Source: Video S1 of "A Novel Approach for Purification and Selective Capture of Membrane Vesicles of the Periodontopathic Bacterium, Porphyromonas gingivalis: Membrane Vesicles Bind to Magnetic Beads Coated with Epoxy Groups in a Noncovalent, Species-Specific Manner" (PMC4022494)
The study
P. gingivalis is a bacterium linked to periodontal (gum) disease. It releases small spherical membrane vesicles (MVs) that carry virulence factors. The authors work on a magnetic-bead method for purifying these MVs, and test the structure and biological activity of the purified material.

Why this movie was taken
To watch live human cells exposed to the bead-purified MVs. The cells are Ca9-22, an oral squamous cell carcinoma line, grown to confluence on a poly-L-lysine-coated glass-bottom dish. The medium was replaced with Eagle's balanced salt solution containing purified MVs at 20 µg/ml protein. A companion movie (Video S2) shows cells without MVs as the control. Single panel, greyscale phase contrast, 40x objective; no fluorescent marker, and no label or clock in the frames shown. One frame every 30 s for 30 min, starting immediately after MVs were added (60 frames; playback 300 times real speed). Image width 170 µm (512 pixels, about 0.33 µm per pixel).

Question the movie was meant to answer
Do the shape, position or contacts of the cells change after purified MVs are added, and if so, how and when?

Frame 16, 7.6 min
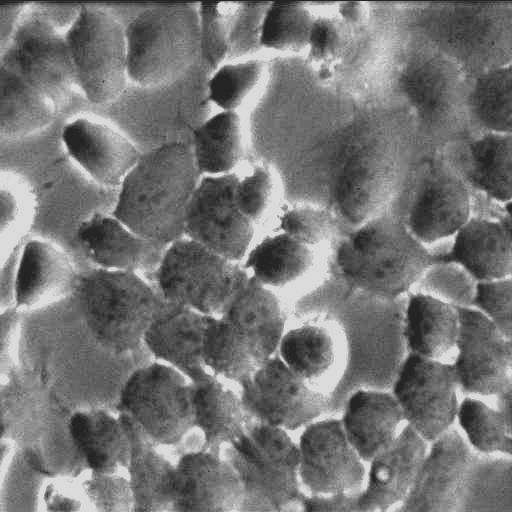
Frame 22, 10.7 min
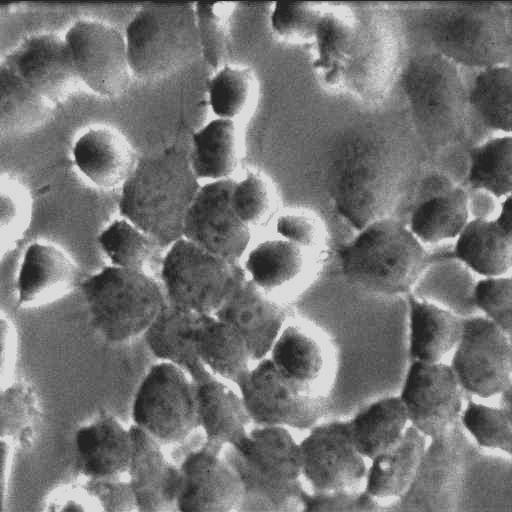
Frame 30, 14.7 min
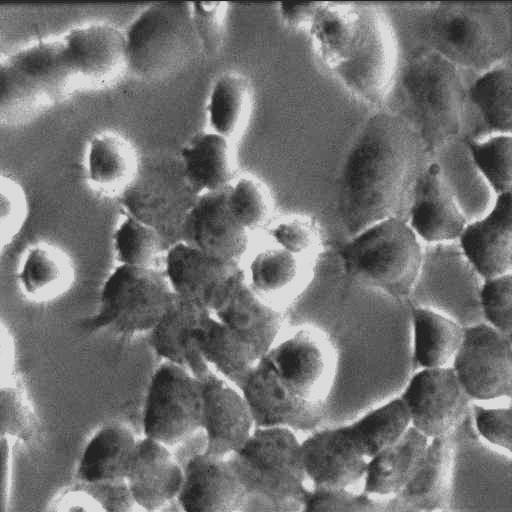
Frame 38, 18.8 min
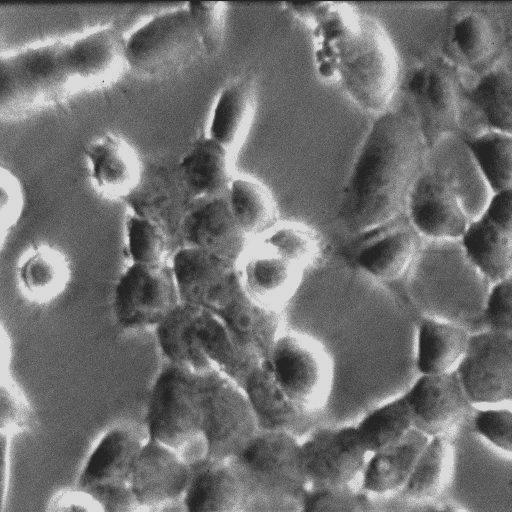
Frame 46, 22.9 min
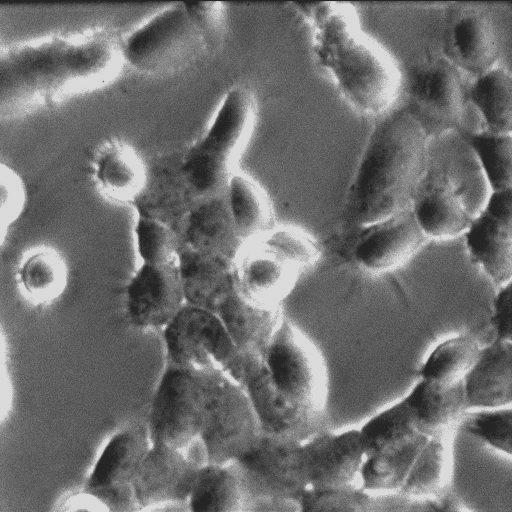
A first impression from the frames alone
One spread cell loses much of its phase contrast without rounding. Seen: at about 8 min this cell is well defined. From about 11.7 min it becomes faint and mottled, close to the grey of bare dish, while still filling the space between its neighbours. Most affected cells instead get smaller and more refractile. Established: phase contrast falls when a cell thins or loses dry mass through membrane permeabilization. Inference: the cell is either stretched thin between contracting neighbours or is leaking. The second reading would qualify the notes' statement that no lysis is evident.

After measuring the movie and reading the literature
A cell fades briefly, then darkens again
One cell in a contracting sheet fades to the grey of the bare dish for about eight minutes while shrinking and keeping its internal texture, then darkens again, which argues against it having been stretched thin or permanently emptied, although no test of its membrane was made.

No dye, quantitative phase image or height map exists for this movie, so the cause of the fade cannot be tested directly. What follows concerns one cell in one movie.

The cell lies between the small round cell and the upper chain. It is flat and well defined until about frame 18, then becomes mottled and close to dish grey, most strongly in frames 22-36. The first reader saw this correctly.

Measurement adds three things. First, the fade is temporary. Dish-minus-core contrast falls from 12±4 at frame 14 to -3±2 at frames 26-31 and returns to 9±1 at frame 54, although the value at frame 59 is uncertain (5±5) and the return is smaller than the starting contrast. The half away from the overlying chain cell shows the same course (20.2, -5.0, then 10.5); the other half was never darker than dish early on, so the fade was not uniform. Second, the bare dish itself darkens by about 10 levels between frames 17 and 29, so part of the loss is the reference moving. Third, the visible outline shrinks from 674±25 to 235±19 µm² between frames 10 and 55, while internal texture does not decline.

Neither proposed reading fits well. A cell stretched thin should spread, and this one shrinks, unless part is hidden beneath neighbours. A cell that had emptied should stay pale; this one darkens and keeps its texture. A small, reversed leak is not strictly excluded.

The target should not be generalised. Of six cluster cells measured, four reach dish grey, but only the target clearly recovers; one neighbour becomes 21 levels brighter than dish and another stays near zero. Reversibility is therefore evidence against leakage in the target only.

The most likely cause is optical, and this part is inferred: rounding neighbours throw haloes, the reference darkens, and the enclosed cell later compacts. Against a pure halo account, the brightening is not limited to the rim. Focus is an unlikely cause, since cluster edges stay about equally sharp through the fade and the authors controlled drift. Video S2 has no bare dish, so it cannot serve as a control for contrast.

The source paper reports rounding and detachment; its Fig 4D already prints this cell faint at 20 min and dark at 30 min, without comment. Purified gingipains round and detach keratinocytes that stay viable (PMC7198712), and haloes are a known artefact (PMC5364506). What remains new is a minor per-cell trace. The practical message is modest: here, phase-contrast grey should not be read as dry mass.

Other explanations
1) Neighbours overlapping the cell or displacing its visible area, about 15%. For: visible area shrinks as neighbours converge. Against: the left half, away from the chain cell, shows the same fade and return. May contribute.
2) Stretched thin, about 12%. For: it bridges two rounding neighbours. Against: visible area falls about 40% between frames 10 and 31; thinning at constant volume needs area to grow, unless part is hidden.
3) Leakage, about 8% in the target. For: nucleoli blur and contrast falls; recovery is only partial by a check. Against: contrast returns, texture persists, area keeps shrinking. Not tested by dye. Cells N and R do not recover, so this movie cannot exclude leakage in them.
4) Focus change, about 5%. For: sharpness declines late. Against: cluster sharpness hardly changes during the fade (26.8 to 25.1) and is lowest when the cell is dark again; focus drift was actively controlled.

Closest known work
PMC4022494 (source, opened; nearest): same field in Fig 4D; rounding and detachment reported, the fade printed but not discussed. What is left as new is only a per-cell grey and area trace.
PMC5364506 (passages opened): halo as an inherent phase-contrast artefact; same optics, no detaching epithelium in the passages read.
PMC7198712 (passages opened): 40 nM gingipains RgpB and HRgpA round and detach gingival keratinocytes in 45 min, still viable by a viability kit; purified enzymes and another cell line, no per-cell contrast.
PMC7755767 (passages opened): P. gingivalis detaches Ca9-22 cells; bacteria, not vesicles; no live contrast trace in the passages read.
PMC6988830 (abstract only): halo and shade-off hinder phase-contrast analysis of moving amoebae.

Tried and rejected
The claim that fading and recovery is general in the cluster was tested and dropped: 4 of 6 cells reach dish grey, 1 of 4 clearly recovers. The idea that the recovery is just the chain cell sliding over was tested in the left half and not supported. Focus and frame faults were checked. Area times contrast as a dry-mass proxy was dropped because phase-contrast grey is non-linear in mass. The first set of discs on cells A, B, D and E was discarded because several sat on bright seams; a check replaces it with checked overlays.

